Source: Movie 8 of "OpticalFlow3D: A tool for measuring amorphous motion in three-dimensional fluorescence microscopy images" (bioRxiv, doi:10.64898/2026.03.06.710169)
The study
The authors present software that calculates a 3D motion vector at every voxel of a fluorescence time-lapse, without segmenting or tracking objects, and try it on samples from single cells to a whole embryo.

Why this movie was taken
It is the organism-scale example. A Drosophila embryo expressing H2av::mCherry (marks nuclei), mounted in agarose at about stage 5, was filmed through gastrulation on a SiMView light sheet microscope; the opposing camera views were fused. Left: nuclear fluorescence (grey). Right: optical flow of the same embryo projected onto the anterior-posterior axis, from -2.5 µm/min (blue, towards posterior, right) to +2.5 µm/min (green, towards anterior, left); pale colours lie near zero. Colour shows motion, not a second marker. Low-reliability regions are masked out. Both panels show the embryo surface. One volume every 30 s; clock in MM:SS, 01:30 to 43:30. Grid spacing 50 µm.

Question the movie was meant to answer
How does movement along the anterior-posterior axis vary across the embryo and over time, and how does it relate to visible changes in the tissue?

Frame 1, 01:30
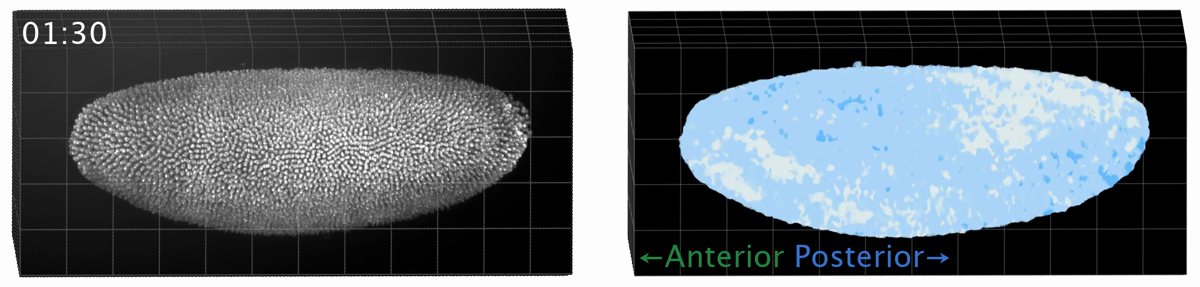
This embryo is about to turn a single-layered sheet into a multilayered body. After thirteen rounds of nuclear division in a shared cytoplasm, a stage 5 Drosophila embryo has roughly 6,000 nuclei at its surface, and membrane grows inward between them to make an epithelium around the yolk. H2Av::mCherry marks the chromatin, so nuclei report where cells go, while membranes and myosin are unseen. In other work, patterning genes then direct local myosin contraction: mesoderm folds in ventrally, the cephalic furrow forms at the head-trunk boundary, the posterior midgut invaginates, and the germband narrows and lengthens by cell intercalation. Because the sheet is continuous and enclosed by a stiff vitelline membrane, a pull in one region should move tissue elsewhere; the flow map tests where and when this happens along the anterior-posterior axis.

For now, the blastoderm is smooth and closely packed, with no furrow or mitotic figures evident on this face. Rounded nuclei clustered at the posterior tip are probably the pole cells, the germline precursors. Most of the surface moves slowly posteriorward, with near-zero patches. Such broad, weak motion, without a clear opposing stream, could be gentle pre-gastrulation tissue flow or slight drift of the whole embryo.

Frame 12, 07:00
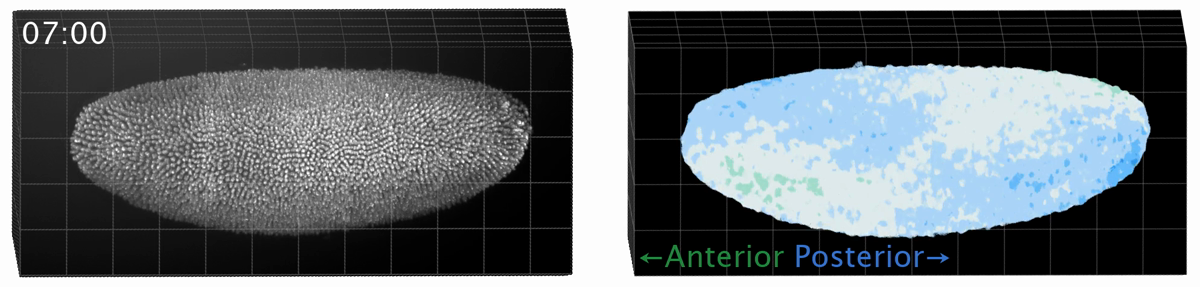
The embryo's slow drift is splitting into regional flows while the epithelium still looks almost unchanged. Dorsal is up, as the labels on a dorsoventral projection of the same embryo (Movie 7) confirm. The ventral-anterior flank slows to near zero and by 07:00 shows patches moving anteriorly, whereas the ventral-posterior flank speeds up posteriorly from about 03:30. The dorsal-anterior side still moves posteriorly, while much of the dorsal-posterior side stays near zero. Tissue is thus beginning to diverge along the axis ventrally and converge dorsally, which uniform drift cannot explain; a fixed speck over the embryo drifts posteriorward at only about 0.14 µm/min.

This fits the earliest flow described in other work: a ventral source and a dorsal sink that precede the ventral furrow, internalise no cells, and accompany stronger basal myosin on the dorsal side (PMC5843464). Dorsal cells may therefore be narrowing, although myosin and membranes are unseen and no fold is visible here. Nuclei largely keep their neighbours, so substantial intercalation is not evident. A faint dorsoventral alignment of nuclei about a third of the way from the anterior tip may mark the future cephalic furrow, though no clear groove exists yet.

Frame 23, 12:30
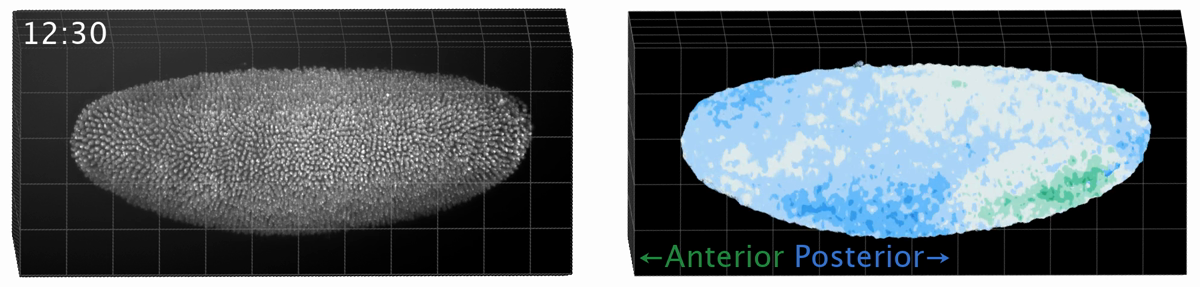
The ventral epithelium now gathers toward its midline and converges along the body axis. From about 09:00, patches of the ventral-posterior flank turn anteriorward, reversing their earlier motion. By 12:30 they form a coherent stream facing mid-ventral tissue, which has moved posteriorward with growing speed since about 09:30. The two streams meet somewhat behind mid-embryo, while the dorsal-posterior side stays slow.

Opposed streams cannot come from drift. Mesoderm contraction is the likeliest driver: in other work, ventral cells constrict their apices and build tension along the axis, which can draw the furrow's ends inward. Here the dorsoventral projection of the same embryo (Movie 7) supports it: from about 10:00 flank cells move ventrally while the lowest visible cells move dorsally, so both sides close on a line low on this flank. The ventral midline is therefore tilted into view, and the axial streams lie along the furrow region itself. In other work, flow source and sink swap sides as the ventral furrow forms (PMC5843464), which would explain why the ventral divergence seen at 07:00 has become convergence. Germband extension fits poorly, since it should carry ventral-posterior cells posteriorward. Nuclei still form a smooth sheet with no clear ventral or cephalic groove, so measurable flow precedes visible folding on this face.

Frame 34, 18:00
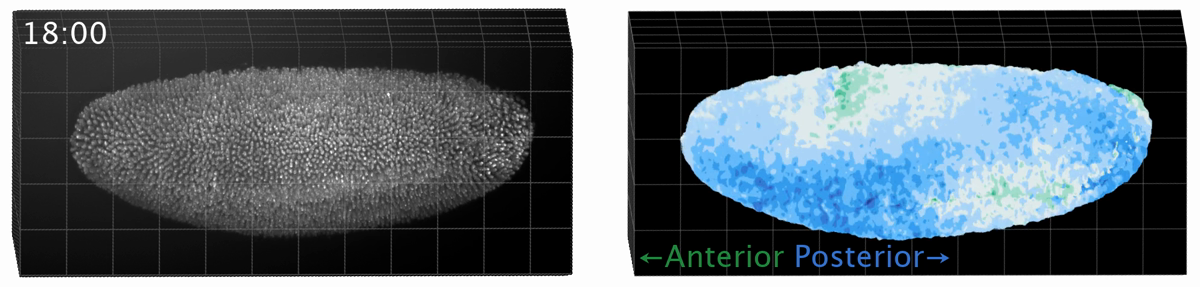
A second pull, at the posterior pole, joins the one along the ventral midline. Axial convergence on the ventral side is strongest around 14:30–15:30, then the anteriorward stream shrinks and is mostly gone by 18:00. Mesoderm invagination has not stopped, however: in the dorsoventral projection of the same embryo (Movie 7), the ventralward flow of the flank keeps spreading through 18:00 against dorsalward flow below it. Posteriorward motion meanwhile extends along the anterior-ventral flank and, from about 16:00, accelerates around the posterior end, even laterally. A small patch at the dorsal-posterior rim moves anteriorward from about 14:30.

Flank cells heading into the pole while tissue leaves it dorsally suggests posterior midgut invagination. An optical section through the same embryo (Movie 9) shows it directly: by about 17:30 a curved pit edge surrounds the bright nuclei at the dorsal-posterior pole, probably pole cells and their neighbours. In other work, constriction of this endoderm pulls the germband along the axis (PMC4636290).

A second convergence appears by 17:00: dorsal tissue just over a third of the way back moves anteriorward, against tissue ahead moving posteriorward. This is probably the cephalic furrow drawing in both sides, supporting the site suggested earlier. Nuclei still show no unmistakable groove there, so flow continues to precede obvious folding.

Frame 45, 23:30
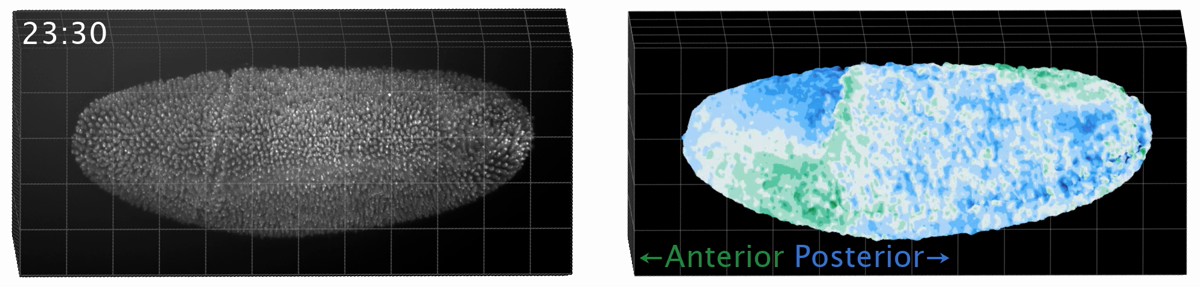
The head–trunk boundary is now folding: the cephalic furrow first shows as a faint line of nuclei around 20:00 and is a clear dorsoventral groove by 21:30, where the flows predicted it. Dorsally, head tissue just ahead of it moves posteriorward faster and over a widening area, against a narrow anteriorward band behind, so both sides feed the fold.

Ventral head tissue does the opposite. Still strongly posteriorward at 20:30, it slows by 21:30 and reverses by 23:30, diverging from tissue behind the groove. Furrow pull alone cannot explain this; perhaps mesoderm tension has relaxed, the extending germband pushes forward, or the enclosed sheet returns the dorsal flow.

Behind the furrow, germband extension is gathering speed. Nuclei on the rear flank, about three-quarters to four-fifths of the way back, move posteriorward at roughly 0.5–2 µm/min around 20:00 and 1–3 µm/min by 22:30. The flow map instead turns pale and mottled there after 21:30; the nuclei do not slow, so it probably fails where displacements between volumes become large. Anteriorward motion spreads along the dorsal-posterior rim, as the midgut pit carries pole tissue dorsally, and completes a circuit around the pole. Ventral invagination overlaps this start: flank cells still move toward the midline, though the opposing flow from below is shrinking. Individual neighbour exchanges aren't resolved.

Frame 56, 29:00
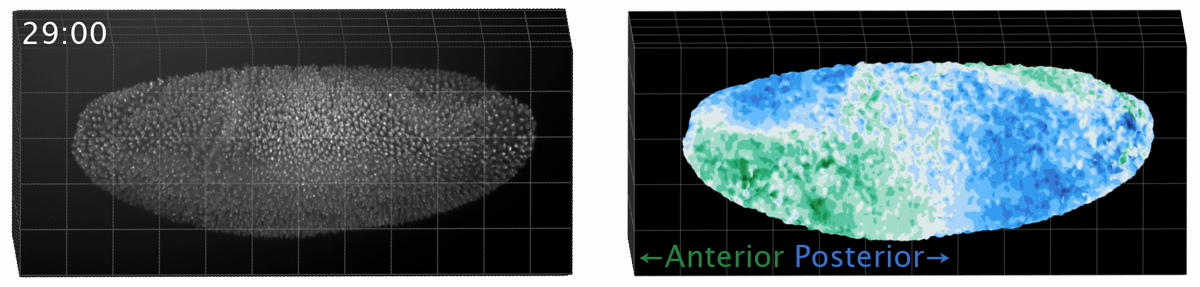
Rapid germband extension is under way: the trunk lengthens from its middle. Between about 23:30 and 27:30, nuclei on the rear flank surge posteriorward at roughly 3–8 µm/min, fastest low down near the posterior end, then settle near 4–5 µm/min by 29:00. The mottled trunk in the flow map hides the beginning of this surge; from about 25:30 it shows the fast zone spreading from the ventral-posterior side well up the flank. Anteriorward motion meanwhile spreads from the ventral head to the snout and back past the furrow, leaving a slow zone near mid-embryo.

The surge coincides with the end of ventral gathering, since tissue below the midline stops moving dorsally by about 25:30 (Movie 7). In other work, mesoderm sealing and the onset of extension are nearly synchronous (PMC4636290). Also in other work, myosin-rich junctions shrink so cells intercalate, while the midgut pulls the germband's posterior end; that probably applies here, though neighbour exchange remains unresolved.

Ventral flow continuous across the furrow favours germband push over relaxed mesoderm tension. Dorsal head tissue still moves posteriorward and the dorsal-posterior rim anteriorward, so opposing circulations at both ends suggest the confined sheet is returning displaced tissue, as in the four-vortex flow of germband extension (PMC5843464).

From about 27:30, nuclei in the dorsal head also become compact and bright, probably the first mitotic domain condensing its chromatin.

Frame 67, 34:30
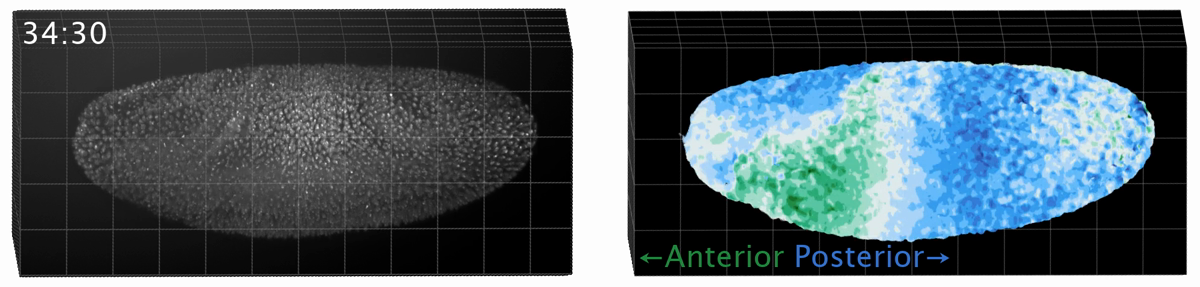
The germband keeps extending, and its posterior part remains the fastest. Nuclei move posteriorward at about 2 µm/min just behind mid-embryo, 3–4 two-thirds of the way back, and 6–9 on the lateral flank nearer the posterior end around 34:00. The flow map shows its strongest band farther forward and a mottled, near-zero patch posteriorly, probably because it underreads such fast displacement. Nuclei at the dorsal-posterior rim likewise move anteriorward at roughly 6–9 µm/min although the map there fades, so the circuit around the pole has strengthened. In an optical section of the same embryo (Movie 9), the midgut pit keeps advancing over the back, its front edge about two-thirds of the way along by 33:30.

Ahead, anteriorward tissue withdraws from the snout and reaches dorsally behind the cephalic furrow. Trunk tissue diverges across a narrower, near-vertical zone, probably fed by flank cells moving ventrally, a strong flow in the companion dorsoventral projection (Movie 7).

The head is now dividing: in its dorsal part, compact bright nuclei give way to small paired bodies around 31:00–32:00. In other work, mitotic domains first appear in the head 15–20 min after gastrulation starts (PMC12527948), broadly consistent here. From 31:00, a ventral-head patch near the snout moves posteriorward against anteriorward tissue, growing until about 33:30. Bright compact nuclei and no clear pit favour local mitotic expansion over anterior midgut infolding, but neither is proven.

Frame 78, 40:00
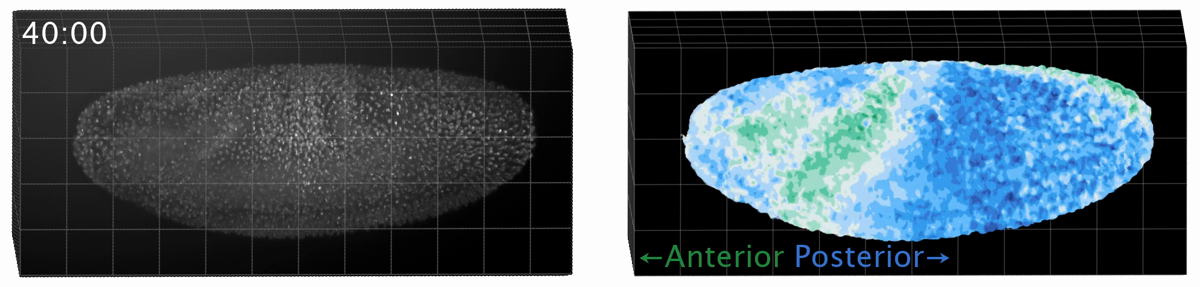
Germband extension has become a sustained posteriorward flow of almost the whole rear half, with flank nuclei still moving at about 4–5 µm/min. The posterior patch regains a readable signal in the map by about 36:30, and anteriorward motion shows again along the dorsal-posterior rim, as speeds there ease. Rim nuclei never stopped moving anteriorward, and in the optical section of the same embryo (Movie 9) the midgut pit advances without a pause, its front edge less than 60% of the way along by 40:00. Germband cells are therefore rounding the pole continuously behind the midgut.

The head's forward movement is meanwhile dying away. Ventral tissue near mid-embryo switches to posteriorward, so the anteriorward region shrinks into an oblique band along the tilted cephalic furrow and weakens by 40:00. Earlier opposed dorsal and ventral flows could have sheared the furrow into this tilt. The ventral-head convergence also softens, so whatever drove it was short-lived.

From about 38:00, lateral head tissue drifts anteriorward in patches, and nuclei there look sparser with scattered bright points. These are probably further mitotic domains following the divisions in the dorsal head; rounding and expanding cells can push their neighbours, as in other work (PMC12527948). The patchiness of the drift would fit that, though individual division figures are hard to resolve here.

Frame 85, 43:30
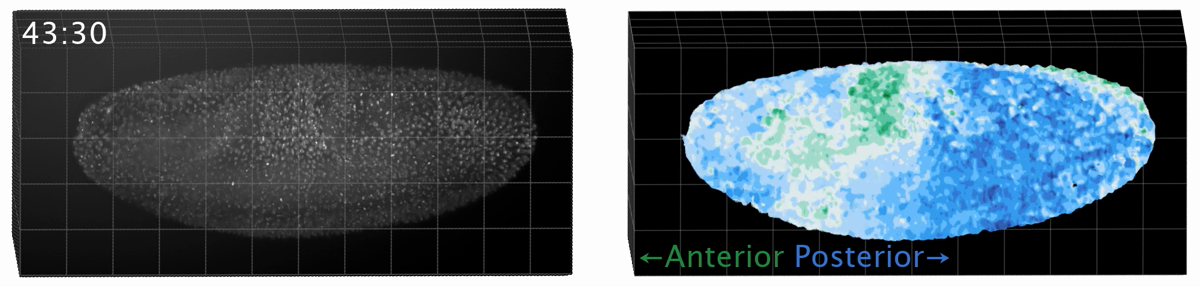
Forward movement in this embryo now splits from one oblique band into a dorsal remnant while the germband keeps extending. The ventral part of the band still moves anteriorward at 41:30, then slows and is nearly gone by 43:00, as posteriorward trunk flow spreads beneath it. Its dorsal part instead strengthens into a compact patch by 43:30, so the weakening I described at 40:00 did not apply to the whole band.

That patch overlies crowded nuclei just behind the cephalic furrow and meets posteriorward dorsal head tissue at a fairly sharp border. The crowded block is narrowing from behind: in the optical section of the same embryo (Movie 9), the front of the midgut pit reaches about 55% of the way along by 43:30. A crumpled transverse crease runs just ahead of that front, and a curved gap in the surface nuclei lies at about the same level, probably a dorsal transverse fold or the lip of the advancing midgut. Compression by germband and midgut coming over the back is therefore plausible, as is continued infolding at the cephalic furrow.

The rear flank still moves posteriorward, with nuclei at about 3–4 µm/min, and the dorsal-posterior rim anteriorward, though the rim narrows. Lateral head drift is now weak and patchy, among scattered compact nuclei that are probably dividing. Extension is therefore unfinished when the movie ends, with distinct local motions replacing the earlier embryo-wide circulation in the head.

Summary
A Drosophila embryo gastrulates as one continuous epithelium confined by its vitelline membrane, so a contraction or fold in one region moves tissue elsewhere. Nuclei report that motion; the forces are inferred from other work. At 01:30 the smooth blastoderm only drifted posteriorward. By 07:00 tissue diverged ventrally and converged dorsally, like the pre-furrow flow in other work (PMC5843464). From about 10:00 ventral tissue gathered toward the midline, low on this flank, and converged along the axis, strongest at 14:30–15:30 and probably drawn by mesoderm contraction. From about 16:00 posteriorward flow accelerated around the posterior end as the midgut pit formed. Dorsal convergence at 17:00 preceded the cephalic furrow, faint at 20:00 and clear by 21:30. Trunk nuclei sped up from about 22:00 and surged at roughly 3–8 µm/min between 23:30 and 27:30, as ventral gathering ended; a mottled, slow-looking map there was not a lull. Head nuclei condensed from about 27:30 and divided by 32:00, while ventral head tissue moved anteriorward. By 43:30 nearly the whole rear flank still flowed posteriorward and the midgut had advanced past 60% of the way forward to about 55% of body length. Extension was unfinished.

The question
The movie answers the first part well for direction: axial motion changes from nearly uniform (01:30) to ventral convergence (12:30), opposed dorsal and ventral head flows (23:30), strong divergence near mid-embryo (34:30), then a mainly posteriorward trunk (43:30). It is less reliable for speed, because nuclei in the rear trunk and at the dorsal-posterior rim often exceed the 2.5 µm/min scale, and the map turns pale or mottled where they move fastest. It answers the second part partly. The cephalic furrow is the best match: flows converged at its site by 17:00, before a clear groove at 21:30, and still met there at 23:30. The companion dorsoventral projection and optical section link ventral convergence to gathering at the ventral midline and the dorsal-posterior circuit to the midgut pit. Neighbour exchanges are not resolved, and timing cannot establish cause.

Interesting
1. Ventral head tissue reversed from posteriorward at 20:30 to anteriorward by 23:30, while dorsal head tissue kept moving posteriorward. The reversal begins as the trunk accelerates, so germband push or return flow in the confined sheet could explain it, and the resulting shear may tilt the furrow. The reversal is clear; its cause is uncertain. Blocking germband extension or furrow formation separately, with full 3D vectors, would distinguish them.

2. A ventral-head patch moved posteriorward against anteriorward tissue from 31:00, growing until about 33:30 and softening by 40:00. Head divisions were already under way and no pit is visible, so a mitotic domain is somewhat more likely than anterior midgut infolding; confidence is low. Membrane and myosin markers, optical sections and string mutants, which block these divisions, would test both.

3. A dorsal patch behind the furrow strengthened anteriorward by 43:30 as the ventral part of its band faded. The midgut front was closing on it, with a transverse crease between them, so compression or folding is plausible; I am moderately sure the motion is local, unsure why. Longer dorsal imaging and laser cuts between patch and midgut would help.

